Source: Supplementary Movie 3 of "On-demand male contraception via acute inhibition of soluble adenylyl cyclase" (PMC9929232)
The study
The authors give male mice small-molecule inhibitors of soluble adenylyl cyclase (sAC), a bicarbonate-regulated enzyme that makes cAMP in sperm, and test sperm function and fertility.

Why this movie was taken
It compares sperm taken from the cauda epididymis of C57BL/6J males one hour after a single oral dose (gavage). Four labelled panels: vehicle (top left, white border), 50 mg/kg TDI-10229 (top right, teal), 50 mg/kg TDI-11861 (bottom left, blue), and TDI-11861 with db-cAMP/IBMX added to the isolated sperm (bottom right, blue). Both TDI compounds are sAC inhibitors; db-cAMP is a cell-permeable cAMP analogue and IBMX blocks cAMP breakdown. Sperm were diluted in inhibitor-free, non-capacitating medium and viewed at 37 °C. No fluorescent marker is described; sperm appear bright on black. No clock or scale bar is visible in the frames supplied. The playback speed is not stated, and many frames are repeats, so clips may be looped or slowed.

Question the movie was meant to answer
How do sperm move after each oral treatment, and does adding db-cAMP/IBMX make any difference?

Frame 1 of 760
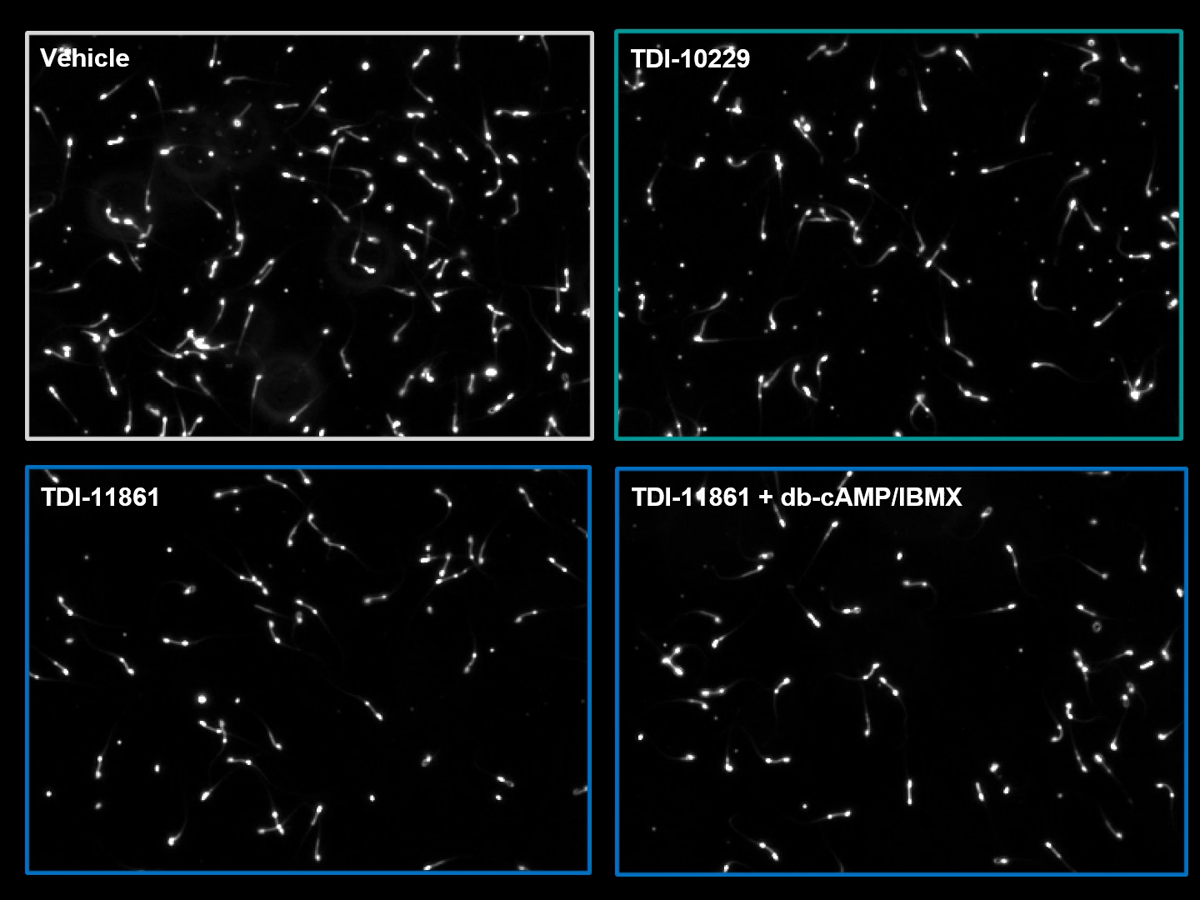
Each cell here is a mature mouse sperm: a head carrying the DNA, a mitochondria-packed midpiece and a long flagellum whose dynein motors slide microtubules to make the beat. Scattered light makes heads and midpieces bright and leaves the thin principal piece faint. Many cells have a second bright spot behind the head, probably a retained cytoplasmic droplet, and some of the free dots may be shed droplets.

Sperm are stored nearly quiescent in the cauda. From other work, bicarbonate met at ejaculation activates sAC, and the resulting cAMP activates PKA, which drives a faster beat and begins capacitation. The experiment asks whether an oral sAC inhibitor still restrains the flagellum once sperm are diluted into inhibitor-free medium, which depends on how much inhibitor stays bound. Because db-cAMP/IBMX supplies cAMP signalling downstream of sAC, rescue would show that the motor is intact and only its signal was missing.

Sperm in all four groups look structurally whole, with heads attached to tails. Flagella are both straight and curved in every group, so shape alone cannot separate beating from resting cells. Vehicle sperm are denser, which may simply reflect sampling. Motility must be judged from later frames.

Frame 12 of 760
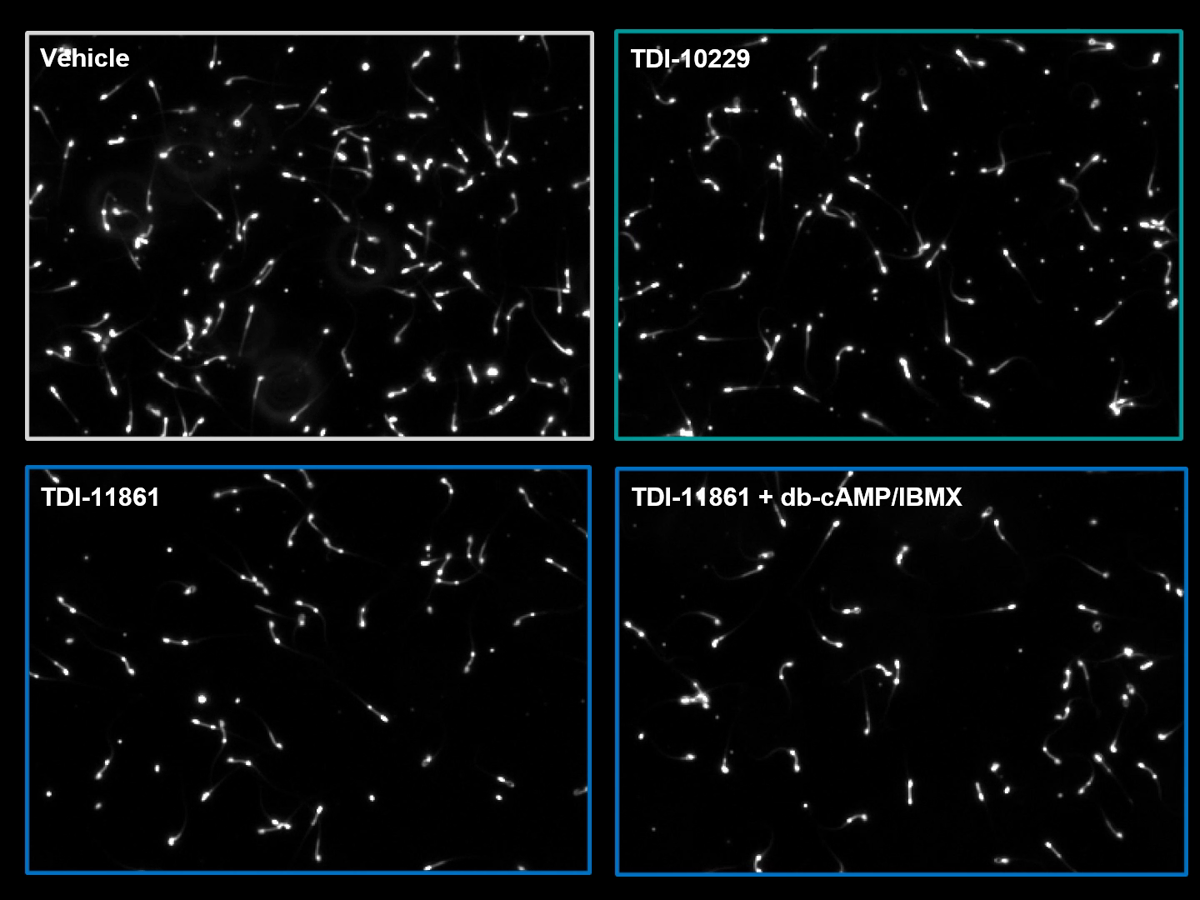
The groups now separate by flagellar activity. With TDI-11861, most sperm hold the same position and tail shape, so their flagella are nearly silent; a few shift or re-bend, including one that turns and one that advances slightly, so the block is strong but not total. With TDI-10229, many sperm swim to new places and others re-bend their tails, alongside some stationary cells. Vehicle sperm are mixed: some swim or pivot while many stay put, so not every still cell reflects drug.

Both drugs target sAC, so the difference probably reflects how long each stays bound after dilution. In biochemical work TDI-11861 dissociates far more slowly, which would let sAC in TDI-10229 sperm recover and make cAMP again.

After db-cAMP/IBMX, many TDI-11861 sperm move and bend. Their dynein motors and energy supply therefore still work, and missing cAMP best explains their stillness. Some remain immobile, so rescue is partial here.

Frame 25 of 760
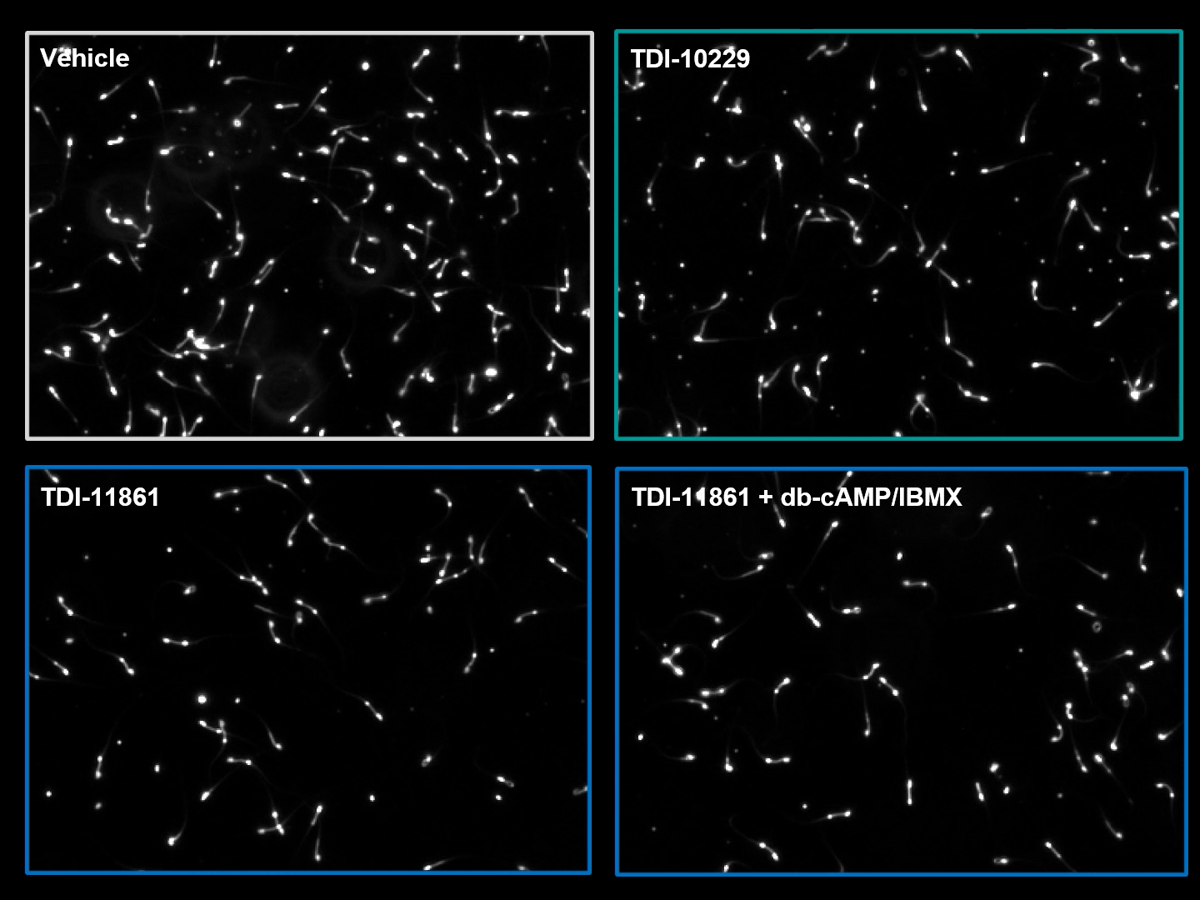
The contrast in flagellar drive persists until the clip starts again: frame 25 repeats the opening frame, so no change into it is behaviour, and a very slow beat in the still cells cannot be ruled out by watching longer. Before that, most TDI-11861 sperm keep the same position and tail curve. A mid-field cell keeps flexing as it points down the field, and one at the upper edge swings round, so some dynein activity remains, perhaps from basal cAMP or incomplete sAC inhibition.

TDI-10229 sperm keep re-bending and moving past neighbours and free particles that stay put, so beating and not flow carries them. A group joined at the heads flexes its tails and advances as a unit, so contact does not cancel its members' thrust.

Vehicle sperm remain mixed. They share the medium in which many TDI-10229 sperm swim, so a weak bicarbonate stimulus alone does not explain the still cells. With db-cAMP/IBMX, swimmers again relocate while several cells stay fixed. Those may be stuck to the glass, damaged or insufficiently stimulated; the movie cannot tell which. The moving cells again support a missing cAMP signal rather than a broken motor.

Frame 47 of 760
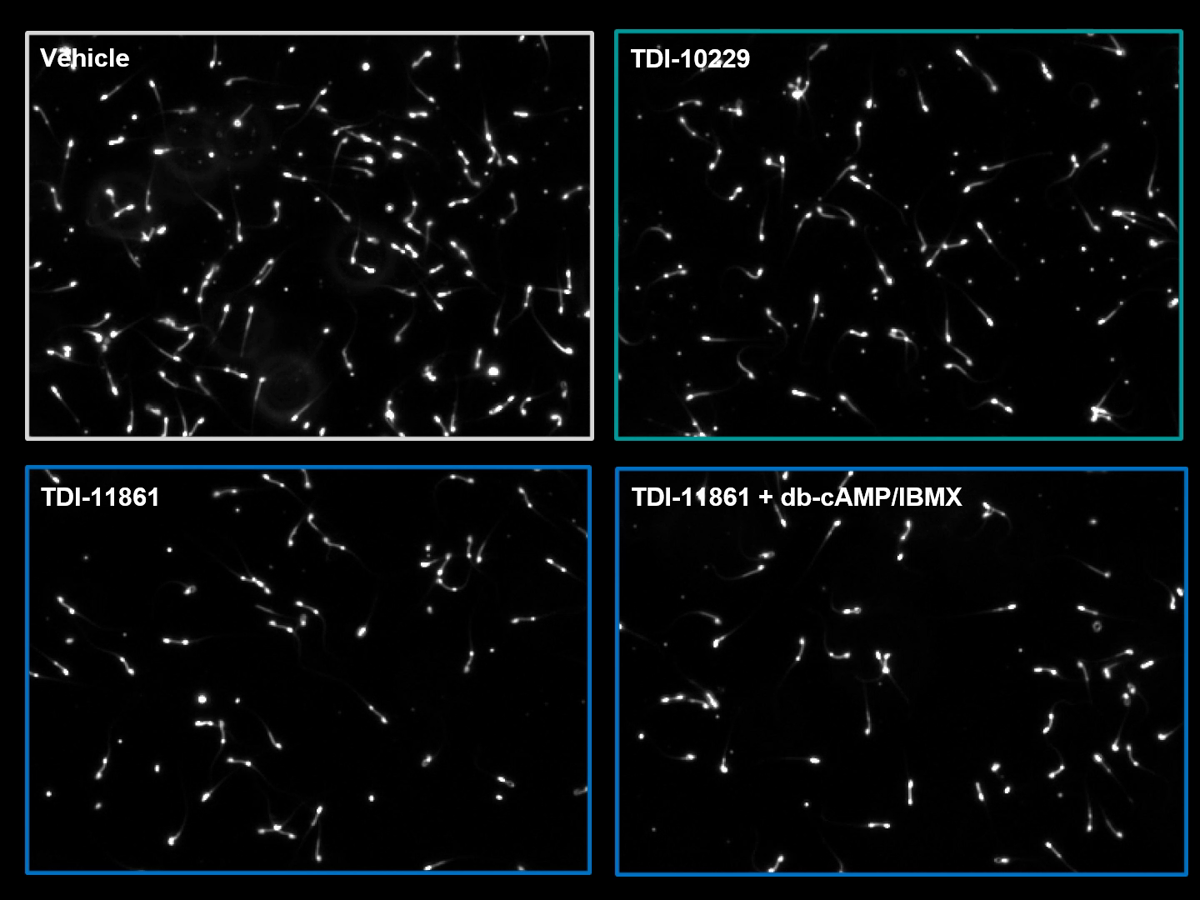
One complete pass of the repeated clip separates the groups by how far their beating carries them. About four in five TDI-11861 sperm hold their place and curve. A mid-field sperm bends its midpiece one way and the other while turning from crosswise to lengthwise and advancing about two head-to-midpiece lengths, and one at the upper edge does much the same, so these cells have a working but slow-going beat. In the crowded group one tail sweeps without carrying its cell away. Because the pass is a repeat, it cannot show whether the block lasts.

About two thirds of TDI-10229 sperm change place or shape, and the fastest cross five such lengths of open fluid. That is more than in the vehicle group, where about a quarter move. This fits inhibitor leaving sAC after dilution: in other work at 37 °C its mean residence on purified sAC is about 8 s, against about 390 s for TDI-11861 (PMC9554468). The movie does not measure binding or cAMP.

With db-cAMP/IBMX, about a quarter to a third of sperm move, several by two to three lengths, while others stay fixed. The added cAMP signal probably restores PKA-driven beating, but responses differ between cells.

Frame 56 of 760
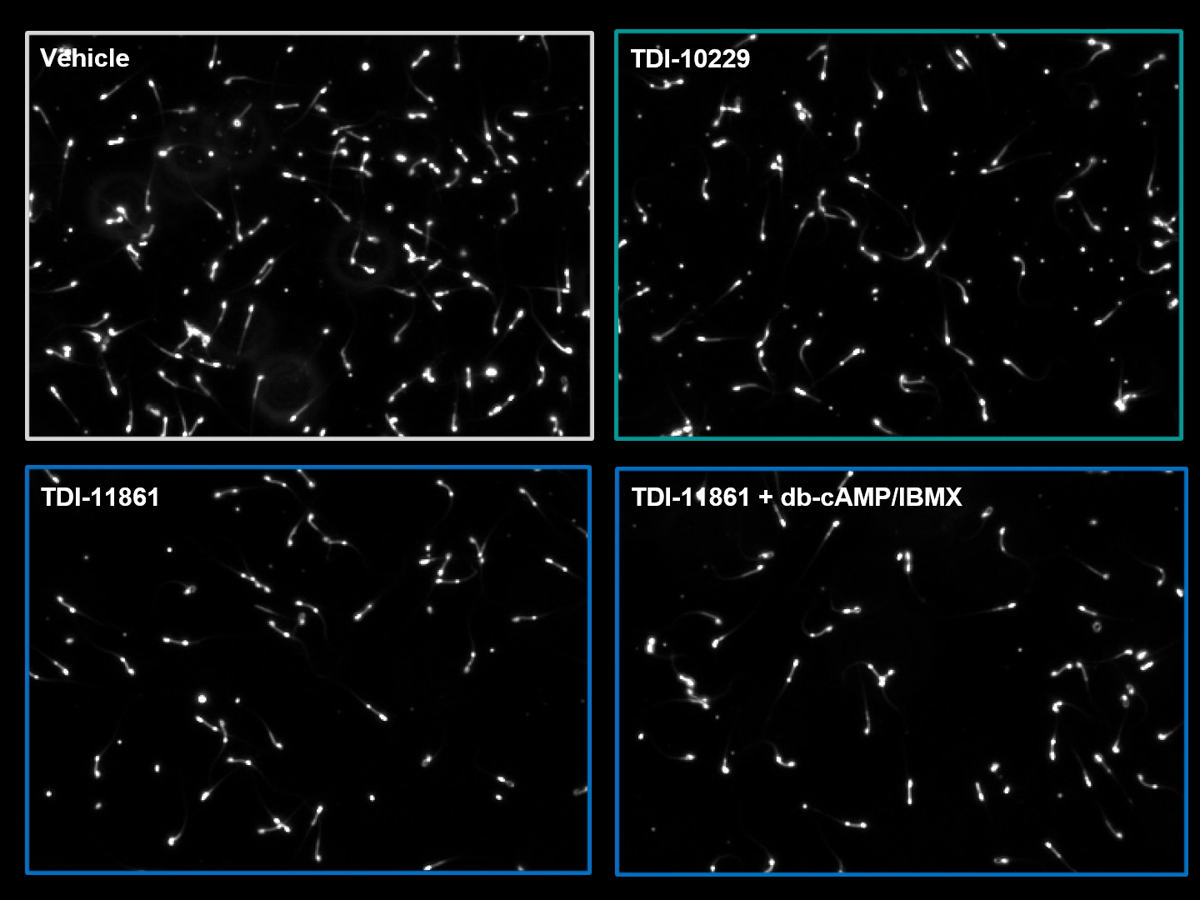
TDI-11861 sperm remain mostly unable to turn flagellar bending into travel: nearly all heads hold position. The mid-field sperm is back to lying crosswise only because the clip has restarted; from there it bends its midpiece alternately and begins to turn with little headway, a neighbouring pair tilts, and the crowded group rearranges slightly. Alternate bending with little progress suggests that dynein still cycles in this cell but drives it weakly.

TDI-10229 sperm show what a driven flagellum does. Several cross open fluid, and some reverse or deepen the curve of the midpiece and tail from one view to the next, as bends form and travel along the axoneme. After its own jump back at the restart, the head-joined group moves steadily onward past a fixed particle with its tails flexing, while nearby straight-tailed cells stay still, so recovery is not uniform.

With db-cAMP/IBMX, sperm again reach new positions and take up strong curves, though others remain fixed. These curves alone do not establish hyperactivation, which also needs calcium entry through CatSper in other work. Vehicle sperm stay mixed, with some moving among many stationary cells.

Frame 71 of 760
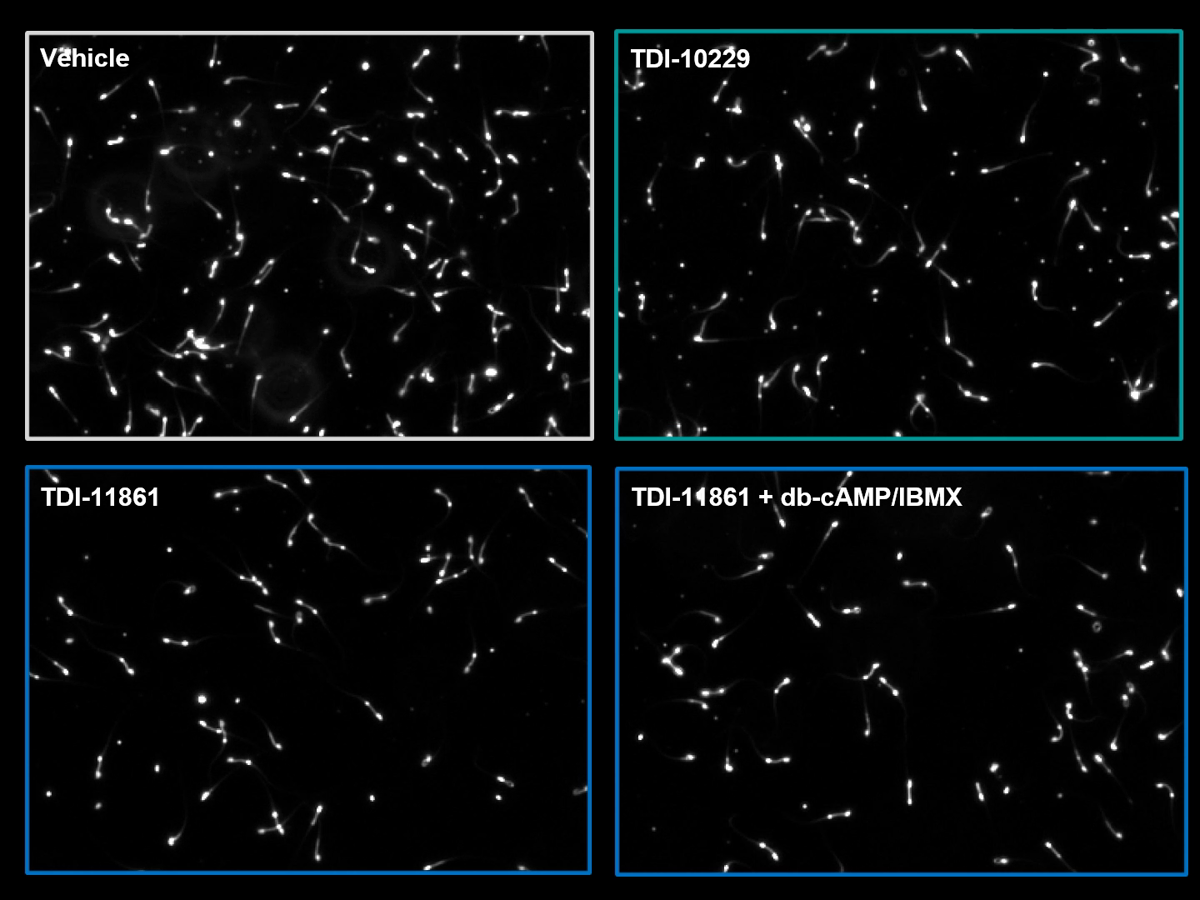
A small minority of TDI-11861 sperm can sustain a propulsive beat. The cell near the upper edge bends its midpiece repeatedly as it swings round and comes to lie along the edge, and the mid-field cell goes from slanting to lengthwise with slow headway, while most flagella keep their old curve and place. Perhaps sAC inhibition varies between cells, or a few retain enough cAMP to keep PKA active. The last view is the opening arrangement again, so cells that seem to have arrived there have not swum in.

TDI-10229 sperm keep crossing open fluid until that restart. In the middle of the field, one swimmer passes a set of resting sperm whose heads and tails do not move, so active and silent axonemes lie side by side in the same fluid.

With db-cAMP/IBMX, a sperm bends its way toward the central pair and the group at one side rearranges, although several neighbours never move. Because the two agents were added together, the movie cannot separate cAMP supply from blocked breakdown. Vehicle sperm remain mixed.

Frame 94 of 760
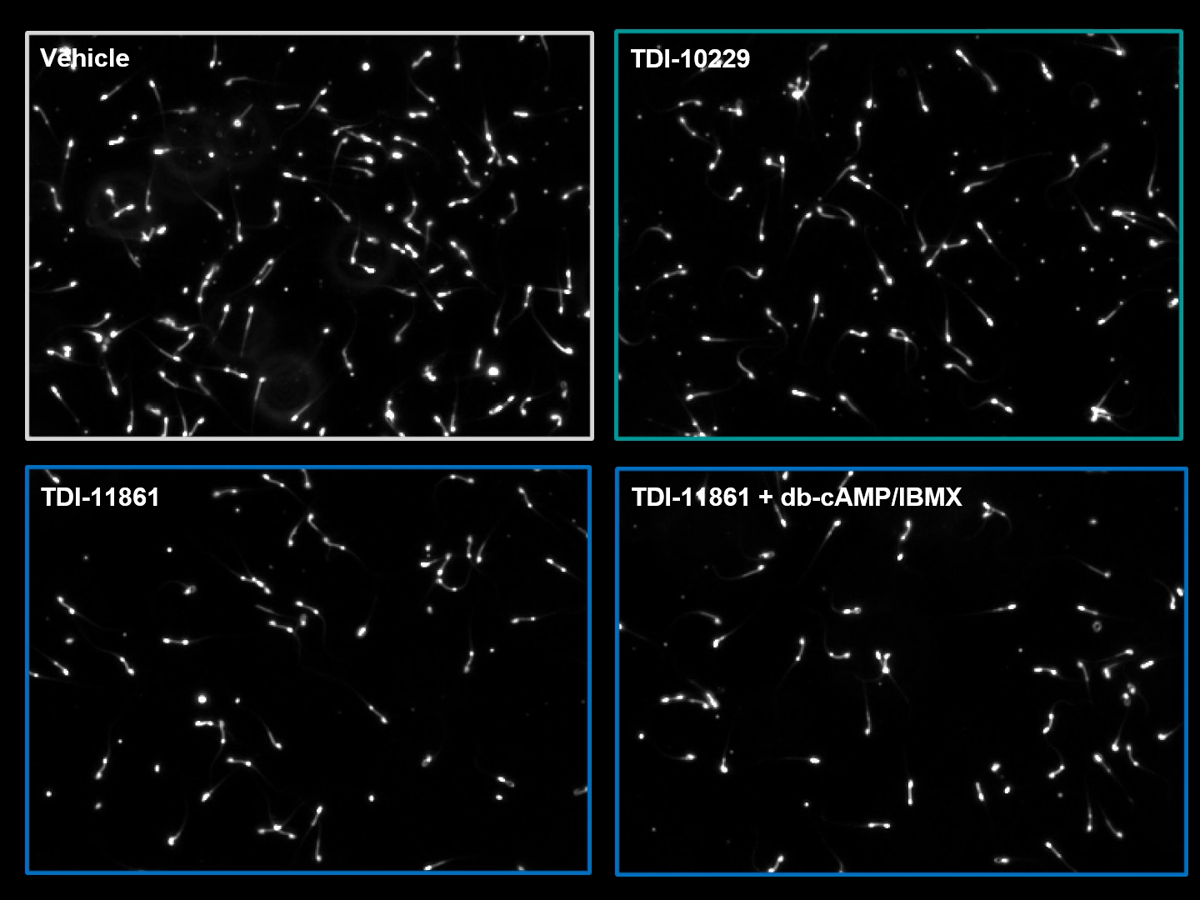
TDI-11861 flagella mostly stay in a resting state: most cells hold the same place and fixed curve, as if their dyneins no longer switch from one side of the axoneme to the other. The exceptions show that the block is uneven. One sperm near the middle beats as it swings from lying crosswise to pointing down the field, one near the upper edge changes place and heading, and in the crowded group a tail sweeps into a deeper curve.

TDI-10229 sperm keep beating, with several crossing the lower field. Among them a pair that appears joined at the heads climbs about four head-to-midpiece lengths with both tails working, so joining does not stop progress.

With db-cAMP/IBMX, a sperm advances about three lengths toward the upper edge and the side group spreads out. Stationary neighbours persist, so rescue remains incomplete. Vehicle sperm stay mixed. The contrast fits sAC still being inhibited by TDI-11861 at sampling, but this pass repeats earlier behaviour and cannot show how long the block lasts; cAMP is not measured here.

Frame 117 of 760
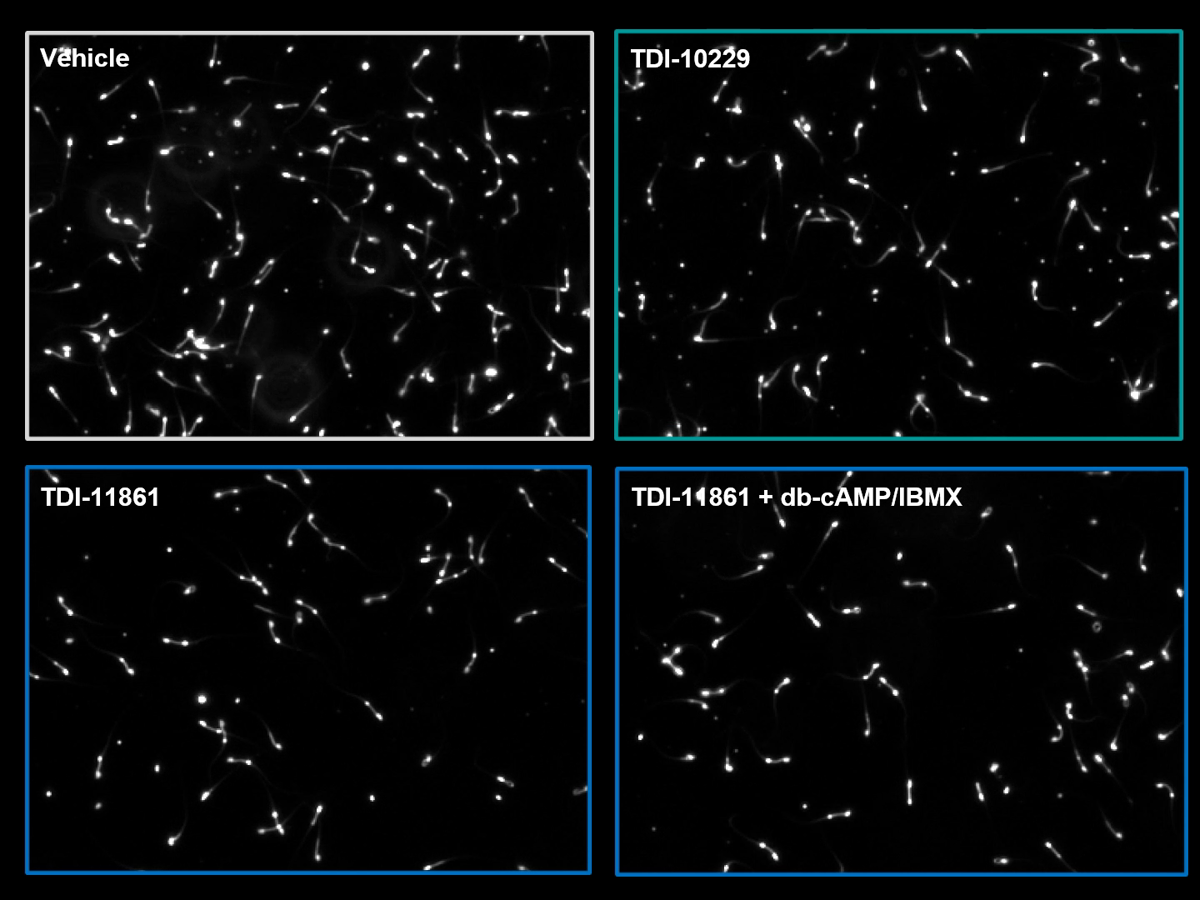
The few active TDI-11861 sperm make slow headway rather than cycling in place. The sperm near the middle beats repeatedly while turning from crosswise to lengthwise and shifting about two head-to-midpiece lengths; its crosswise pose in the last view is the clip starting again, not a swing back. Its axoneme can reverse its bend, so its motor works. Another sperm at the upper edge turns and re-bends, but most flagella are unchanged, which fits sAC still being inhibited.

TDI-10229 sperm keep turning bends into travel: many cells in the lower field move and re-curve, and a head-joined group travels about two lengths in one direction while its members' tails flex in turn. Its sudden return is again the restart.

With db-cAMP/IBMX, sperm advance through the upper middle of the field, a central pair rearranges, and several lower cells swim or shift. Stationary neighbours share the same fluid, so flow is an unlikely cause. Vehicle sperm remain mixed. A repeated clip cannot show whether the TDI-11861 block would lift without added cAMP.

